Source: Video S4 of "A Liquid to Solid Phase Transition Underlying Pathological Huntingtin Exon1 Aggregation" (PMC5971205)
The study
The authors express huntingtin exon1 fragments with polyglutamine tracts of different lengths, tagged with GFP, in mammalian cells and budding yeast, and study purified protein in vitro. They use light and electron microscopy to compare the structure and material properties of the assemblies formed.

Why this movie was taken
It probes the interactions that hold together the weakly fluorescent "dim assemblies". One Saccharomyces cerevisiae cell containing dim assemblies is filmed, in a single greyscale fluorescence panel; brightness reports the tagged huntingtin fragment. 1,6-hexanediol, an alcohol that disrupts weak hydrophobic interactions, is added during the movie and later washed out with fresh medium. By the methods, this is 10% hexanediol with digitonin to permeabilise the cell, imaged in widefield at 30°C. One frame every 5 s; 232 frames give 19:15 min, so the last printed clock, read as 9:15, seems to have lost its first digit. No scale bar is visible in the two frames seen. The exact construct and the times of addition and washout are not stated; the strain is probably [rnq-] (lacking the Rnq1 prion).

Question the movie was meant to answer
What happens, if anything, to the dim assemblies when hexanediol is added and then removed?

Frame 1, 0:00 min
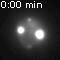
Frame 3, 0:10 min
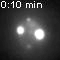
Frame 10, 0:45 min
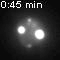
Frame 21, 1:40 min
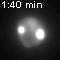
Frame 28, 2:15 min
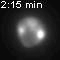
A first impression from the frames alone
Huntingtin assemblies re-form near their old sites after minutes with no visible body. Seen: two large bodies and two faint spots dissolve by about 3:20. From 10:50 to 11:25, new bodies appear on both flanks and at the far end, close to the original sites. The fourth match is weaker, because the original faint spot lies between two new bodies (the patch condensate and its small neighbour). The larger flank body returns against the same stretch of rim, although its centre now lies further out. Known: a fully mixed pool nucleating homogeneously has no memory of position. Inference: sub-resolution seeds may survive hexanediol, a membrane or organelle surface may favour nucleation, or thin cytoplasm around the vacuole may leave only a few available pockets. Each would mean something different for clearing assemblies from cells.

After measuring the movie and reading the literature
Dissolved huntingtin droplets return near their old places
In one yeast cell, huntingtin droplets dissolved by an alcohol came back near their old positions after it was washed out, but the faint brightness pattern left in between predicts this about as well, so no memory beyond a fixed layout is shown.

The test that would show positional memory, repeated dissolve and re-form cycles in many cells with organelle markers, cannot be run here, and the nearest substitute came out against it. When simulated bodies are pinned to the faint brightness maxima left while the droplets are dissolved, the old positions give no significant extra match (p 0.08-0.28). Everything below is one cell and one cycle.

What is seen: hexanediol dissolves two large huntingtin exon1 bodies and two faint spots, and washout brings back five bodies. All four old sites have a new body within 3 px, on average 2.4 px after drift correction, against 4.8 px for rotated or mirrored layouts and 5.7 px for random cytoplasmic placement (p about 0.01 and 0.004). First-appearing spots match less well, and the flanks alone give p 0.076 or 0.042.

The details narrow the claim. Only the left body re-forms directly on its old spot. The right one begins as two droplets either side of the old place, which merge, an event the authors mark in Figure 3D. The far-end body returns 11 degrees away. The top match is a diffuse patch that brightened throughout hexanediol. The fifth body has no predecessor.

Nor was the cell featureless in between. Both flanks stay roughly 20-30% brighter than the neighbouring rim, at a plateau, within 0-3 degrees of their old bodies. I favour a static layout: pockets of cytoplasm around a dark area, probably the vacuole, or a favourable surface. Neither is tested, and one measurement is unhelpful: cytoplasm width is not greatest at the flanks, and the far-end site is thin. Brightness-weighted random placement is also beaten, so the layout explanation is incomplete.

Seeds remain possible. Unresolved clusters would also give a steady excess, and the same alcohol leaves solid remnants of aged 25QP-GFP droplets in vitro. But yeast dim bodies are 89% mobile by FRAP, and two off-centre droplets are not what one central seed predicts.

The source reports rapid re-formation and coalescence without mentioning position, yet its kymograph through both flanks shows both tracks returning. Figure S3B has no washout. The same assay was used earlier on Rnq1 assemblies and P bodies, and fixed seeding sites are known for plant photobodies. What is left as new is a measured position match in one cell, and that the residual pattern accounts for it. I judge it modest and mostly ordinary.

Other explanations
1. Surviving sub-resolution seeds, about 20%. For: sites keep a roughly 20-30% local excess; width alone does not explain flank positions; in vitro, hexanediol leaves small solid remnants. Against: those in vitro droplets were 25QP-GFP aged 20 min; yeast dim bodies are 89% mobile by FRAP; the plateau does not decay; the right body begins as two off-centre droplets; 1 of 5 new bodies has no predecessor. Not tested directly.

2. Nucleation on a membrane or organelle surface, about 20% (part of the static landscape). For: all new bodies lie in the rim cytoplasm; fixed nucleating sites are known for other condensates. Against: nothing measured; no markers. Cannot be separated from pockets.

3. Chance in a thin annulus, about 15%. For: one cell, four bodies, post hoc nulls; flanks alone p 0.076 or 0.042; leave-one-out up to 0.10. Against: most rotation and placement nulls p 0.002-0.04.

4. Artefact, about 5%. Against: drift under 1 px, no duplicates, and the left site rises from 109 to 144 while its surround stays 79-81, frames 128-133. Focus/background changes do not coincide with re-formation.

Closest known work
Nearest: PMC5971205 (source, opened): same cell; re-formation and coalescence reported; kymograph shows both flank tracks returning. Left as new: position stated and measured for all four bodies, and the finding that the dissolved-state pattern accounts for it.

PMC4522596 (Kroschwald 2015, opened at passages): same assay in yeast; non-amyloid Rnq1PD assemblies and P bodies re-form after hexanediol washout (Fig 1E, 3D, Videos 2, 5). Different proteins; no statement on position in passages read; figures and videos not seen.

PMC6749095 (opened at passages): mutant huntingtin inclusions in yeast are dynamic and associate reversibly with the vacuolar membrane; no hexanediol passage returned.

PMC13392045 (opened at passages): plant photobodies nucleate at defined subnuclear seeding sites. Same kind of idea, different protein and compartment; no dissolve and re-form cycle in passages read. PMC11058242: search abstract only.

PMC10088059 (opened at passages): ER contacts regulate P-body biogenesis and fission; no return-to-site test in passages read.

PMC6642089 (search abstract only): RNA seeds condensate nucleation in cells.

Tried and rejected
- Memory beyond the static map: not supported. Map-pinned null p 0.08-0.28; old angles do no better than map angles.
- Cytoplasm width alone as the cause: not supported at the flanks, which are at the 69th-74th percentile and not at width maxima; the far end is thin.
- Brightness-weighted chance placement: rejected at p 0.005-0.027.
- Drift: 0.6-0.7 px per axis; correction leaves the match.
- Duplicate or spliced frames: none at re-formation.
- Slow incomplete dissolution: flank contrast reaches a plateau by about frames 43-49.
- Local peaks in a difference-of-Gaussians filter during dissolution: not used as evidence for seeds, because the rim itself gives positive values.
- Other movies: mmc8 and mmc2 have no re-formation phase.
- Literature searches found no direct huntingtin return-to-site report; keyword search of open papers only.

